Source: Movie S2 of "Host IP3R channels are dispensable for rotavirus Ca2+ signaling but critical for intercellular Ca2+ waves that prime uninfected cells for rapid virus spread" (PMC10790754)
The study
The authors infect cultured cell monolayers with rotavirus, film cytosolic calcium live, and test what the host IP3 receptor (IP3R), a calcium release channel of the endoplasmic reticulum, contributes to calcium signalling and to infection.

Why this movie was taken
It compares infected human HEK293 cells that have IP3R (left panel, "HEK293") with HEK293 cells in which all three IP3R genes are knocked out (right panel, "HEK293 IP3R-TKO"). All cells are engineered to express the cytosolic calcium sensor GCaMP6s (green, brighter when calcium rises). The virus is SA11-mRuby, which carries the red protein mRuby3 in its gene 7, so red reports viral gene expression in infected cells. The methods for live imaging give a low dose (MOI 0.01) and widefield fluorescence with a 20x objective. The printed clocks run from 0.0 to 3.8 h (left) and 3.9 h (right), about 1 min per frame; what time after infection 0.0 h corresponds to is not stated. Scale bars 50 µm; the right panel carries two overlapping bars of different lengths, so its scale is uncertain.

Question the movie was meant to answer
How does calcium behave over time in infected cells and in the cells around them, with and without IP3R?

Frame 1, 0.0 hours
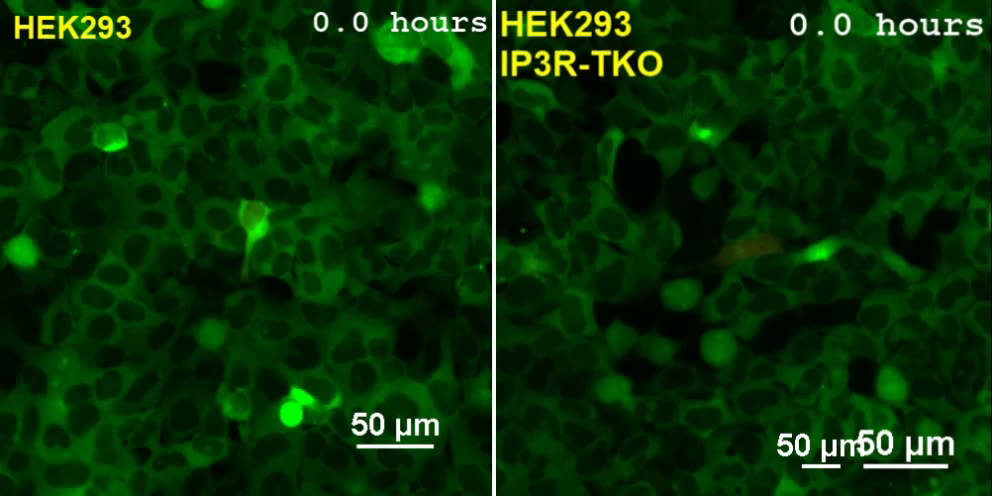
These HEK293 monolayers use calcium as a messenger: pumps keep cytosolic calcium low and load the endoplasmic reticulum (ER), and IP3R lets that store out when a surface receptor triggers IP3 production. Rotavirus exploits this store. In other work, its protein NSP4 leaks calcium from the ER, and infected cells release ADP, which activates P2Y1 receptors on neighbours and spreads calcium waves. The knockout asks which of these signals need IP3R: those inside the infected cell, those in its neighbours, or both.

At this moment most cells in both monolayers look near rest, with dim GCaMP6s in the cytoplasm around darker nuclei that largely exclude the sensor. Each field already holds a central cell expressing viral genes, shown by mRuby3, among neighbours without evident mRuby3; those could still be uninfected or at an early stage. The IP3R-containing infected cell also has strong GCaMP6s signal, whereas the knockout infected cell is dim, beside a bright, elongated mRuby3-negative cell. That contrast cannot yet be assigned to IP3R, because a single frame does not separate high calcium from high sensor expression or a thicker cell. The scattered bright, rounded cells are probably dividing, loosely attached or dying. Only changes over time will reveal signalling.

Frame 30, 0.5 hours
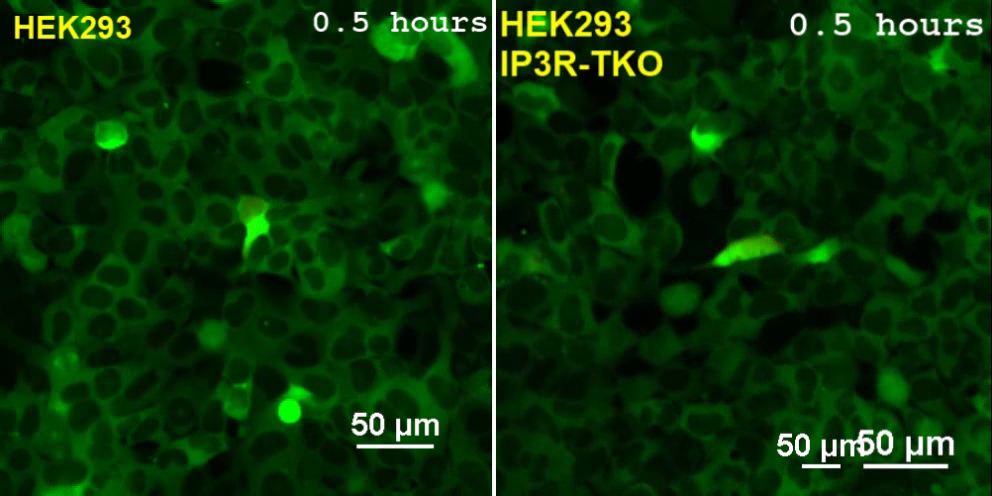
The infected cell with IP3R is firing repeated calcium transients, and one of them coincides with a calcium rise in its neighbours. Its GCaMP6s signal falls almost to nothing by 0.05 h while mRuby3 remains, so the brightness at 0.0 h was largely calcium, not just sensor level or thickness. It flares alone near 0.1 h, together with touching cells near 0.2 h, and alone again about four minutes later, before a longer rise builds from 0.4 h. After the shared flare the infected cell and its neighbours are all at rest in the next frame, so that pulse passes within about a minute. Neighbours without evident mRuby3 rising briefly beside an infected cell fits a released signal such as ADP opening their IP3R, though gap-junction spread is possible and the direction of spread was not resolved.

The knockout infected cell also fires: dim at 0.0 h, it is strongly bright by 0.05 h and back at rest by 0.1 h, then rises at 0.2 to 0.3 h and again from 0.4 h, with no comparable flare around it. Its rises therefore cannot need IP3R; NSP4 leak and store-operated entry are plausible sources. One pair of cells cannot yet establish the difference in neighbours.

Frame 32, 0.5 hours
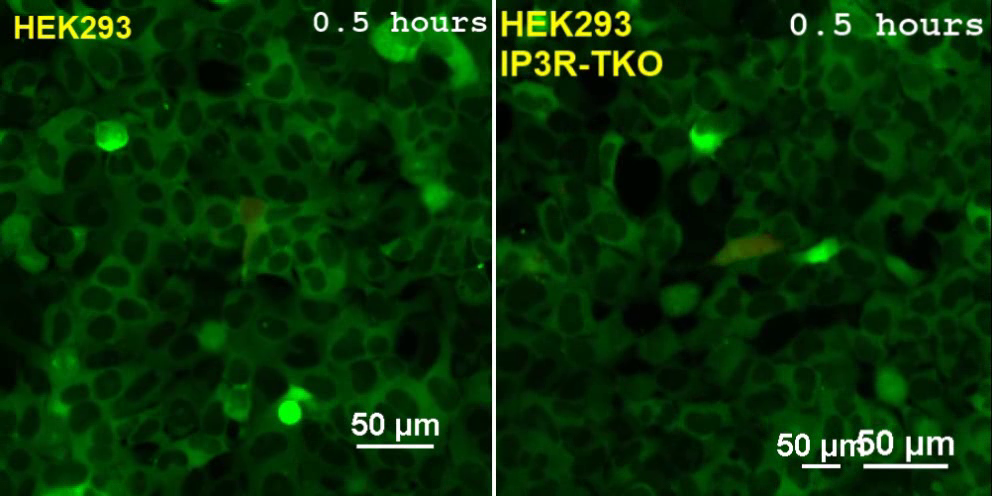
Both infected cells end a calcium transient in this interval, so in each the rise is a discrete event rather than a steady flood. Each stays bright for about one more minute, then drops within a single frame step to near-resting GCaMP6s, leaving mRuby3 as its main signal. Surface pumps and ER reuptake must now be outrunning calcium delivery, so entry or release has slowed sharply. Because the knockout cell falls just as abruptly, IP3R closure cannot be required to end a transient; calcium-dependent inactivation of store-operated channels is one possible brake. The near-simultaneous falls are presumably coincidence, since these are separate cultures.

Neighbours show no matching wave. One mRuby3-negative cell far from the infected IP3R-containing cell flares for about a minute, without visible spread. In the knockout, the elongated mRuby3-negative cell brightens as its infected neighbour quiets, and another near the field's edge dims. So mRuby3-negative knockout cells are not wholly silent, though early infection or local shape change could contribute.

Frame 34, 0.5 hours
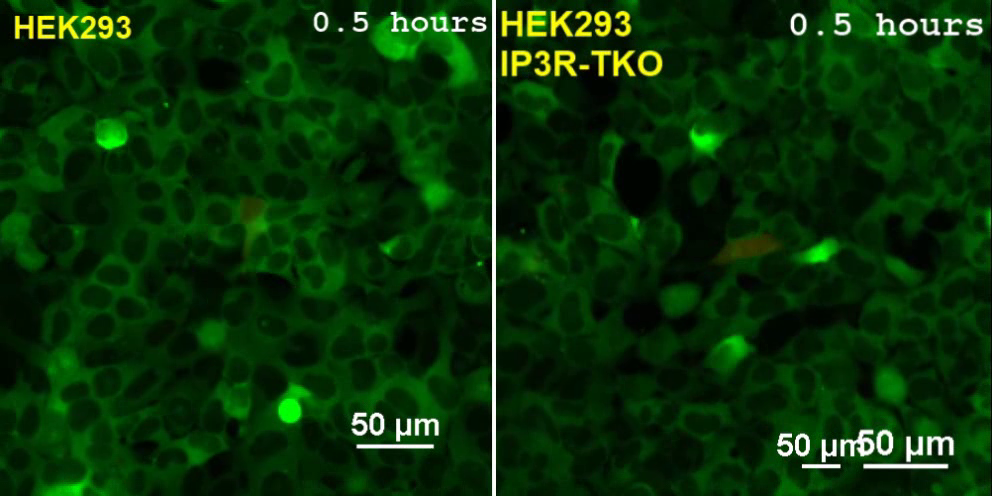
The infected cell with IP3R fires again, and this time the flare is brief and shared. From near rest, it and the ring of mRuby3-negative cells touching it brighten strongly within one frame step of about a minute, then all return close to baseline by the next. A second joint rise, centred on the same cell as at 0.2 h, makes coincidence unlikely and supports a signal originating there. ADP acting through P2Y1 and IP3R would fit, with dilution and breakdown probably confining it to near neighbours. All the cells rise between frames, so direction is still unseen and gap junctions remain possible. The fast recovery suggests one pulse of store release, with pumps soon clearing the calcium.

The knockout infected cell stays quiet, so its lack of responding neighbours now tests nothing. Two separate mRuby3-negative cells, neither touching it, brighten alone. Their rises cannot use IP3R; calcium entry is plausible, though rounding could contribute.

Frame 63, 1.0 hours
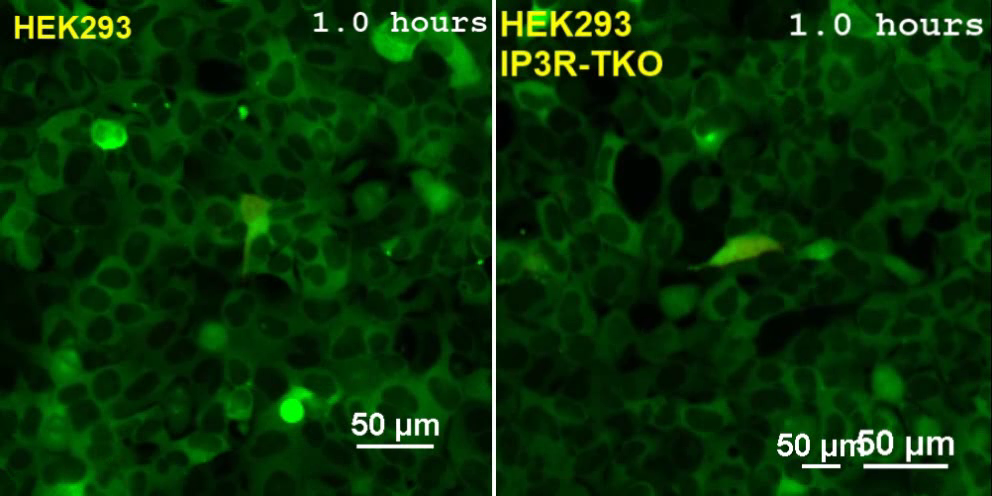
Both infected cells keep cycling calcium, and the knockout cell now reaches near-maximal GCaMP6s signal without IP3R. It stays near rest until shortly before 0.7 h, then remains raised in every frame to 0.9 h with several peaks, falls abruptly, and fires shorter transients up to 1.0 h. Its 0.7 to 0.9 h signal is therefore one sustained rise with fluctuations, at least at one frame per minute. Such behaviour suggests that NSP4 leak and store-operated entry, alternating with pump recovery, can drive strong signals by themselves.

The IP3R-containing infected cell flares for a minute or two soon after the last shared response, again for several minutes from 0.85 h, returns close to rest, and flares fully once more at 1.0 h, already fading now. Its neighbours stay dim during all of these, so a large calcium rise in the infected cell does not always coincide with a shared one; perhaps ADP release is intermittent, or a brief wave was missed.

Neighbours of the knockout cell also stay dim at its peaks, consistent with lost relay but not decisive. The lone mRuby3-negative knockout cell that flared at 0.5 h is dim by 0.6 h, favouring a calcium transient over rounding.

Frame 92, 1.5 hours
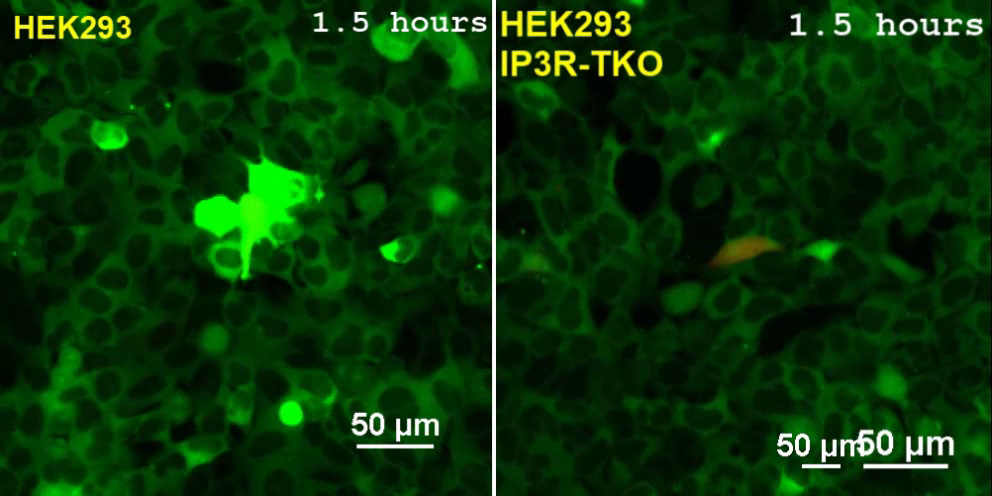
The infected cell with IP3R shares calcium rises with its neighbours three times here, while most of its own signalling stays private. It is intensely bright for much of 1.1 to 1.3 h with adjoining cells dim; only in the last frame of that rise do touching cells flare, and all are near rest a minute later. Near 1.45 h one touching cell brightens more than the infected cell itself, with a weak rise opposite. At 1.5 h touching cells on both sides reach display-limiting GCaMP6s together with it. A neighbour brighter than its presumed source fits poorly with calcium simply leaking through gap junctions, although sensor levels may differ; neighbours probably release their own stores through IP3R, triggered by ADP or perhaps by IP3 crossing junctions. Shared rises seem to need an intermittent trigger beyond high calcium in the infected cell. A distant mRuby3-negative cell flickers from 1.1 h, apparently independently.

The knockout infected cell also cycles, quiet at 1.2 h and strongly bright at 1.4 h, then quiet again by 1.5 h. No ring responds in any frame, although a wave shorter than a minute could be missed. Its elongated neighbour brightens alone at 1.5 h, when the infected cell is quiet.

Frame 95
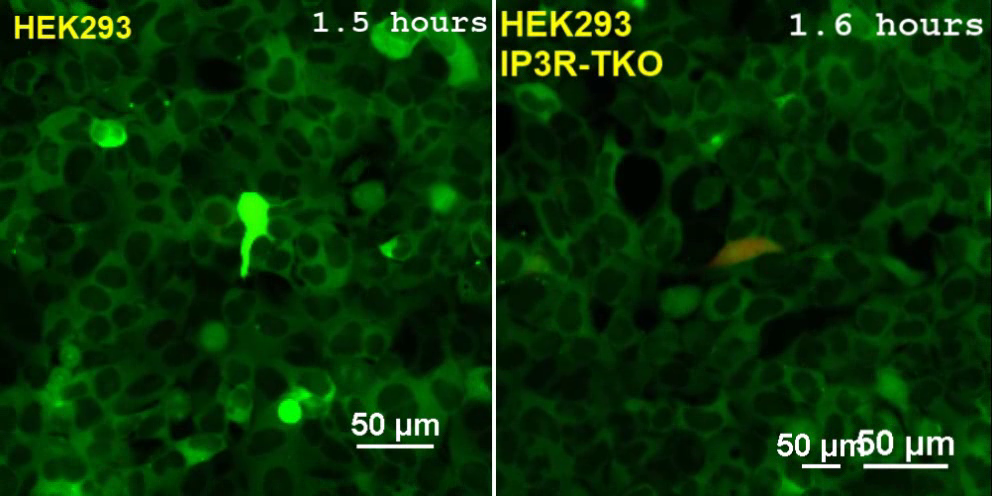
The infected cell with IP3R holds its calcium high after its neighbours have finished their response. The touching mRuby3-negative cells drop to near rest within one frame step, while the infected cell stays bright for about three more minutes, with strong GCaMP6s signal to the tip of its process. At 0.2, 0.5 and 1.3 h it had fallen together with them, so this persistence is new. Neighbours probably get a single pulse of IP3R release that ends as ADP or IP3 is cleared, with pumps then recovering the calcium. The infected cell keeps receiving calcium, plausibly through NSP4 leak and store-operated entry. Its later peak evokes no new rise around it, which further weakens calcium itself flowing through gap junctions and supports a separate, intermittent trigger.

The knockout infected cell stays quiet, so it cannot test relay here. Its elongated neighbour falls to near rest in about a minute, so a brief calcium transient is possible without IP3R.

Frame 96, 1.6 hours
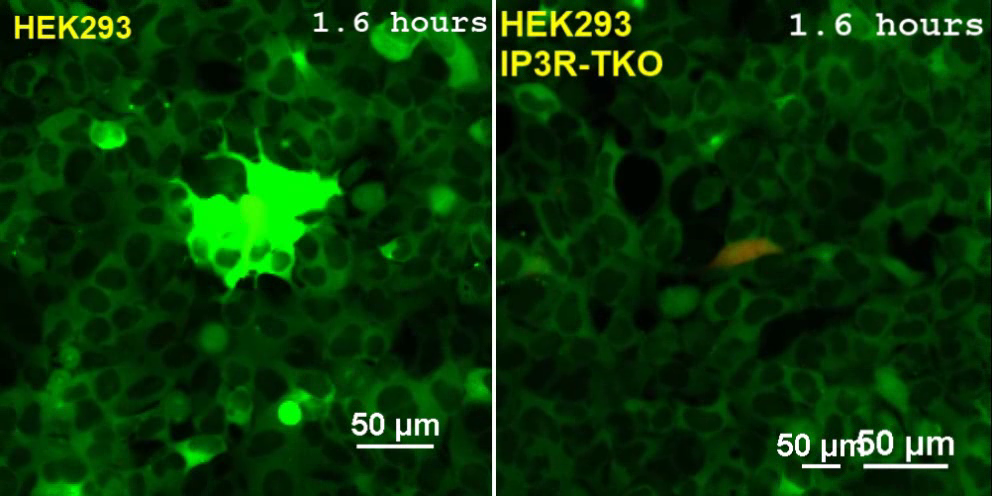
The infected cell with IP3R is now at the centre of the largest shared calcium response so far, the sixth in view. It was already bright while its neighbours rested; now touching mRuby3-negative cells reach display-limiting GCaMP6s signal, in a patch roughly 115 µm across including their thin extensions. That order supports the infected cell as the source, though the spread itself falls between frames. This also qualifies my last note: its peak may have led to this response after a short delay, so it counts less against gap-junction spread than I suggested.

The response stops sharply at cell borders, and one adjacent cell stays dim, so each cell seems to cross its own threshold, as regenerative IP3R release would allow. Differences in receptors, stores or sensor level could explain the exception. Because neighbours recovered only minutes ago, their stores and receptors must regain responsiveness quickly.

The knockout infected cell remains quiet, so relay is untested there.

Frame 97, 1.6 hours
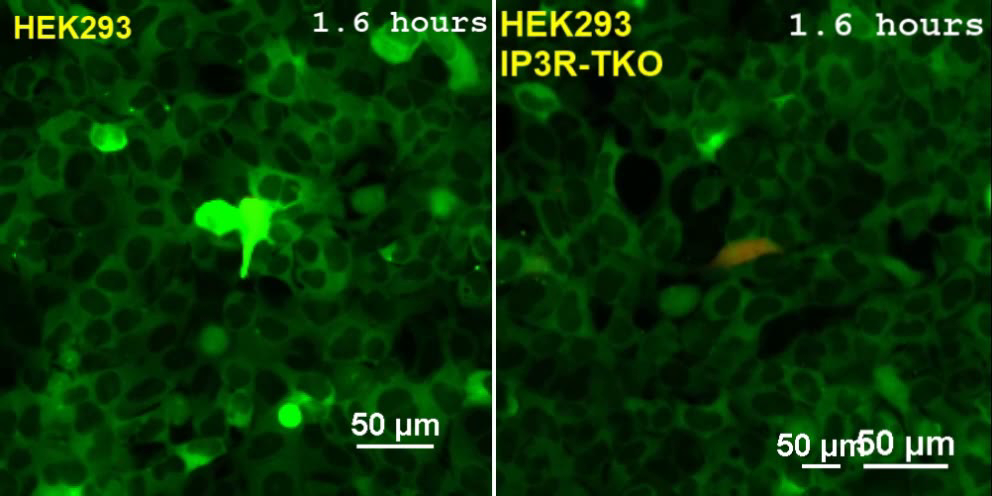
The neighbours are ending their shared calcium response cell by cell, while the infected cell with IP3R stays near maximal. Within minutes at most, most of the ring falls to near-resting GCaMP6s, with dark nuclei again visible inside dim cytoplasm. Pumps must clear even this large rise quickly, which fits a short pulse of IP3R release rather than continued influx.

Recovery is uneven. One touching cell without evident mRuby3 remains display-limiting, and a few cells on the infected cell's other side keep a weak residual signal. The persistent cell might receive more ADP, be coupled to its neighbour by gap junctions, or be infected too early to show mRuby3; a second transient between frames is also possible. So recovery, like triggering, seems to be set partly within each cell.

The knockout infected cell stays quiet, so relay remains untested. A separate mRuby3-negative knockout cell brightens modestly, apparently independently of it.

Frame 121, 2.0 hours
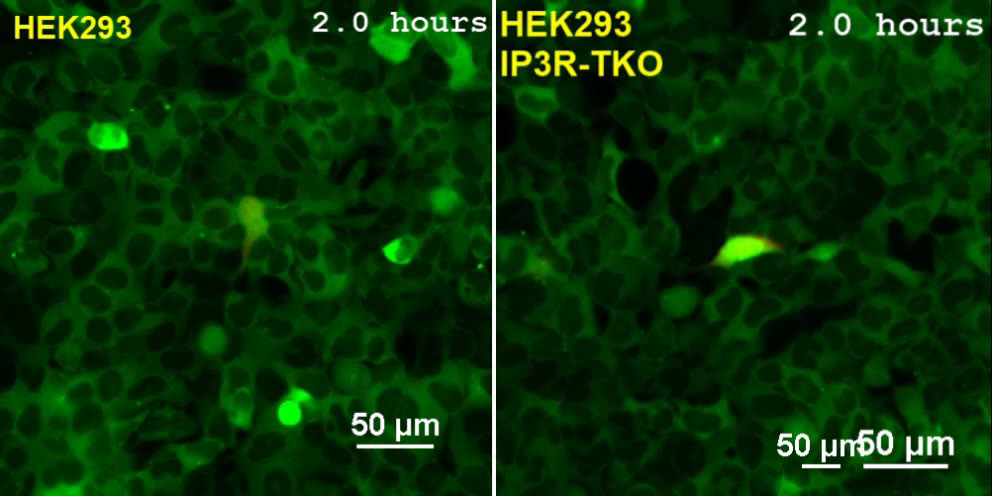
The infected cell with IP3R holds high calcium for about 20 minutes after its neighbours recover, apart from a dip of about a minute near 1.9 h, then falls toward rest by 2.0 h. GCaMP6s fades first in its thin process, perhaps because more pump surface per volume clears calcium faster there, though display saturation may hide an earlier decline in the thicker body. Such a plateau fits NSP4 leak with store-operated entry. Near 1.7 h thin parts of cells pressed against its body flare for one frame; otherwise its neighbours stay quiet, so sustained calcium alone does not appear to trigger a wide response.

The touching cell that was slowest to recover is near rest a minute later, and faint mRuby3 now shows over its nucleus. Cells equally close on the infected cell's other side show none, so scattered light is an unlikely source. Early infection could explain its longer response.

The knockout infected cell brightens from one end just after 1.6 h, fills within minutes and, despite a partial dip, remains elevated, so IP3R is not needed for prolonged signals. Its elongated neighbour brightens intermittently, and another adjacent cell flashes for one frame near 1.9 h, but no ring responds.

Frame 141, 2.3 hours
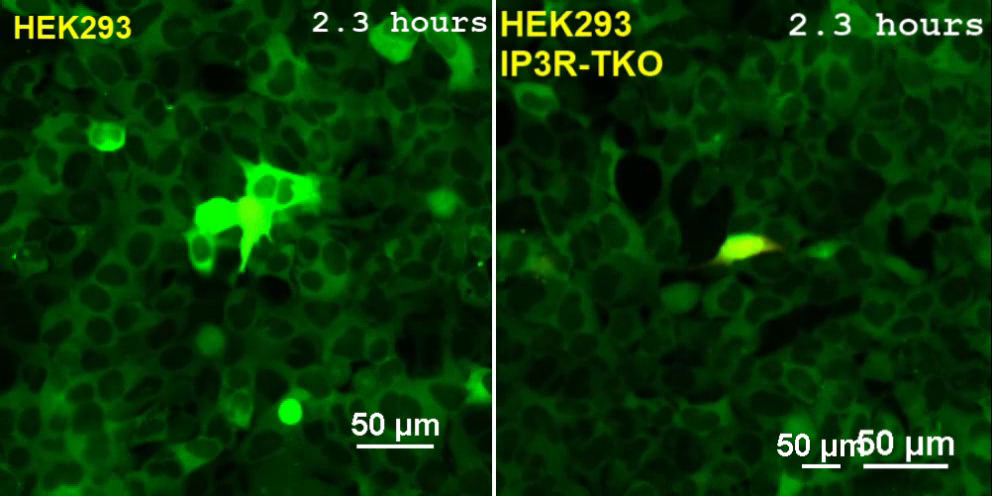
The infected cell with IP3R accompanies shared calcium responses of very different size during one sustained rise of its own. It refires just after 2.0 h and is bright in every frame through 2.3 h. Near 2.15 h only the touching, faintly mRuby3-positive cell brightens clearly, with a weak rise in cells on the opposite side, and all recover within about a minute. Just before 2.3 h only thin parts of cells pressed against the infected cell flare. Two minutes later the faintly positive cell, one beyond it and a group opposite flare strongly, while other adjoining cells stay dim. Graded trigger release, such as varying ADP, acting on cells with different thresholds would fit. The faintly positive cell keeps gaining mRuby3, strengthening the case for early infection; it may be primed, or even a second source. With the infected cell already continuously high, the neighbours' separate pulses again favour their own IP3R release over passive calcium flow.

The knockout infected cell dips partway by 2.2 h, then recovers, without a responding ring. Its scattered mRuby3-negative flashes are away from it and look independent.

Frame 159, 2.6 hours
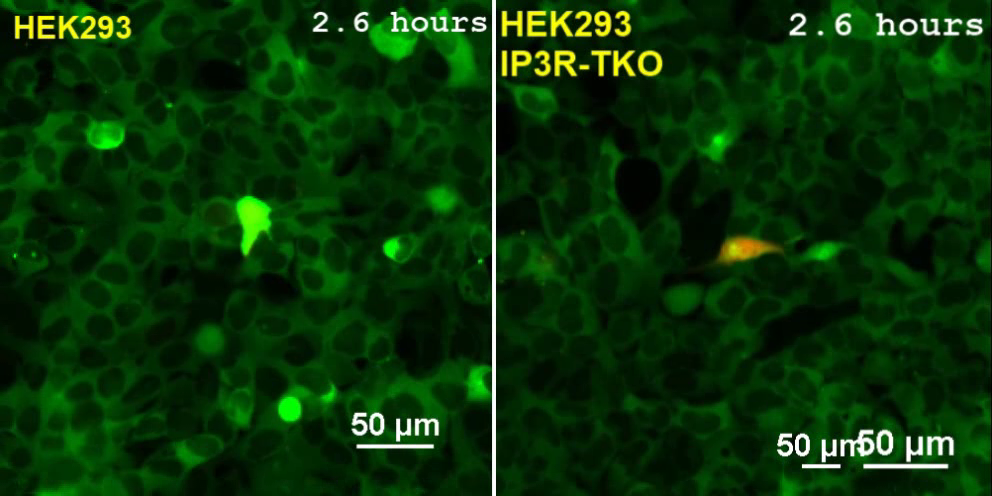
The infected cell with IP3R stays bright in every frame while its neighbours fire and recover again. The ring is back near rest a minute after the 2.3 h flare, flares again near 2.5 h, and is quiet in the next frame. This time cells around the infected cell's process join, whereas the faintly mRuby3-positive cell responds less than at 2.3 h. That weakens my suggestion that it is primed or a second source. A changing set of responders fits brief, perhaps directional ADP release acting on cells with different recent histories. Stores refilling within about ten minutes would allow the group opposite the faintly positive cell to respond to both.

The infected cell's process shortens by roughly 8 µm, most of it across this flare. Its mRuby3 tip draws back too, so this is retraction rather than fading sensor, possibly calcium-driven contraction or early cytopathic change; pressure from contracting neighbours is also possible.

The knockout infected cell falls to an intermediate level by 2.4 h, with mRuby3 evident, flares to near maximum for about two minutes at 2.5 h, then declines. Its elongated neighbour brightens by 2.6 h and one separate mRuby3-negative cell from 2.5 h, but no ring forms.

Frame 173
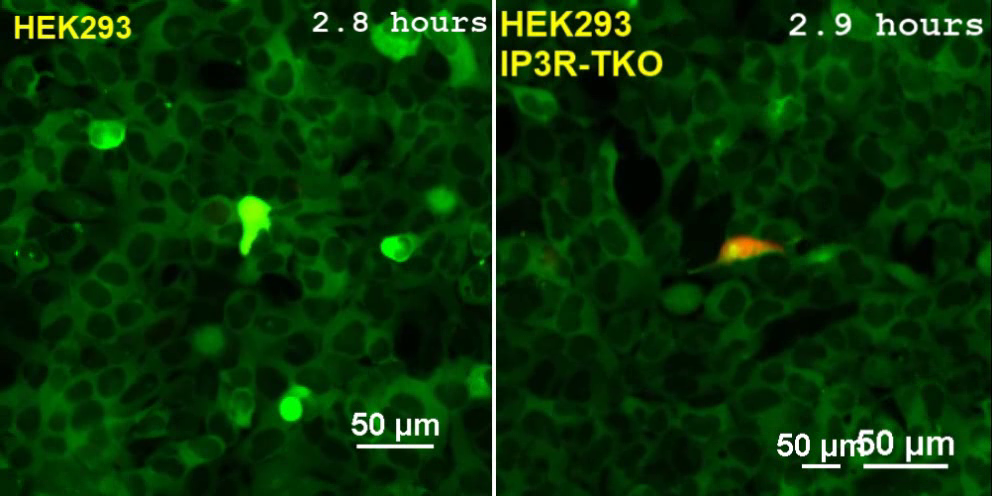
The infected cell with IP3R takes part in two more shared calcium responses, on either side of a brief interruption of its own long rise. Near 2.65 h the faintly mRuby3-positive neighbour flares strongly with only thin or weak responses elsewhere. GCaMP6s in the infected cell then drops to an intermediate level near 2.7 h, exposing mRuby3, and is strong again within about two minutes. Calcium supply probably slackened briefly while pumps kept working, then NSP4 leak and store-operated entry, or IP3R release, resumed. About a minute after that restart, near 2.8 h, the faintly positive cell and the group opposite reach display-limiting GCaMP6s, and all are at rest in the next frame. Response size again varies while the infected cell's visible calcium is similarly high, so a separate, graded trigger such as ADP fits. The infected cell's process stays short. A distant mRuby3-negative cell dims and then rebrightens on its own schedule.

The knockout infected cell stays intermediate with no abrupt rise, with mRuby3 dominating, so relay is weakly tested. Its elongated neighbour flickers, a separate mRuby3-negative cell fades, and another nearby brightens modestly, without a ring around the infected cell.

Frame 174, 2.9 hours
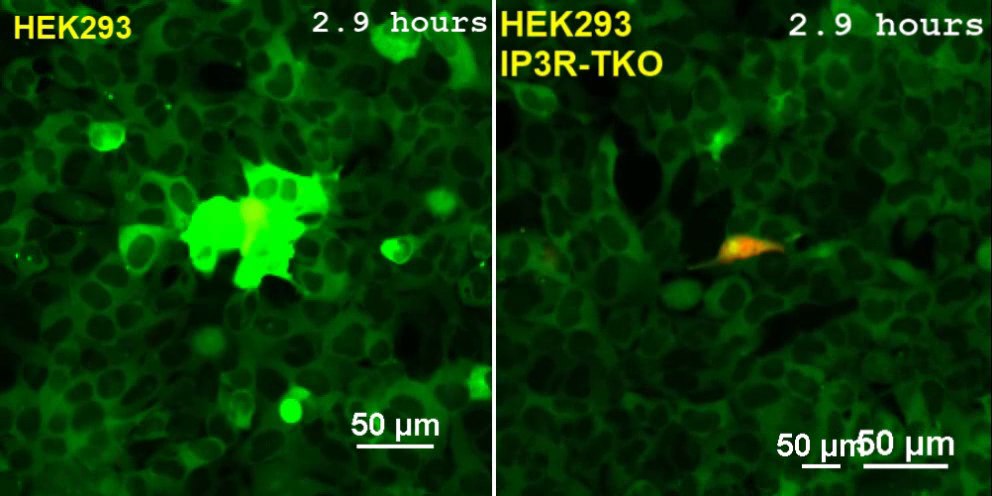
The infected cell with IP3R drives another large shared calcium response, slightly exceeding the one at 1.6 h. It was already bright while its ring rested; now touching cells on both sides, including the faintly mRuby3-positive one, reach display-limiting GCaMP6s. Coming about five minutes after the last shared flare, this wider response argues against depleted stores limiting these neighbours for long.

The response also weakens outward: a cell beyond the faintly positive one brightens only moderately and others near it slightly, extending the reach to roughly 150 µm, while distant cells stay at rest. That gradient fits a released pulse, probably ADP, being diluted until it falls below the threshold for IP3R release, though the outer cells might also be just starting or finishing. Both sides joining suggests a larger pulse, making directional release less necessary. Some cells bordering the patch stay dim, again showing cell-specific thresholds.

The knockout infected cell stays low to intermediate, with no ring, testing relay only weakly. A separate mRuby3-negative cell brightens as another nearby fades, apparently independently of it.

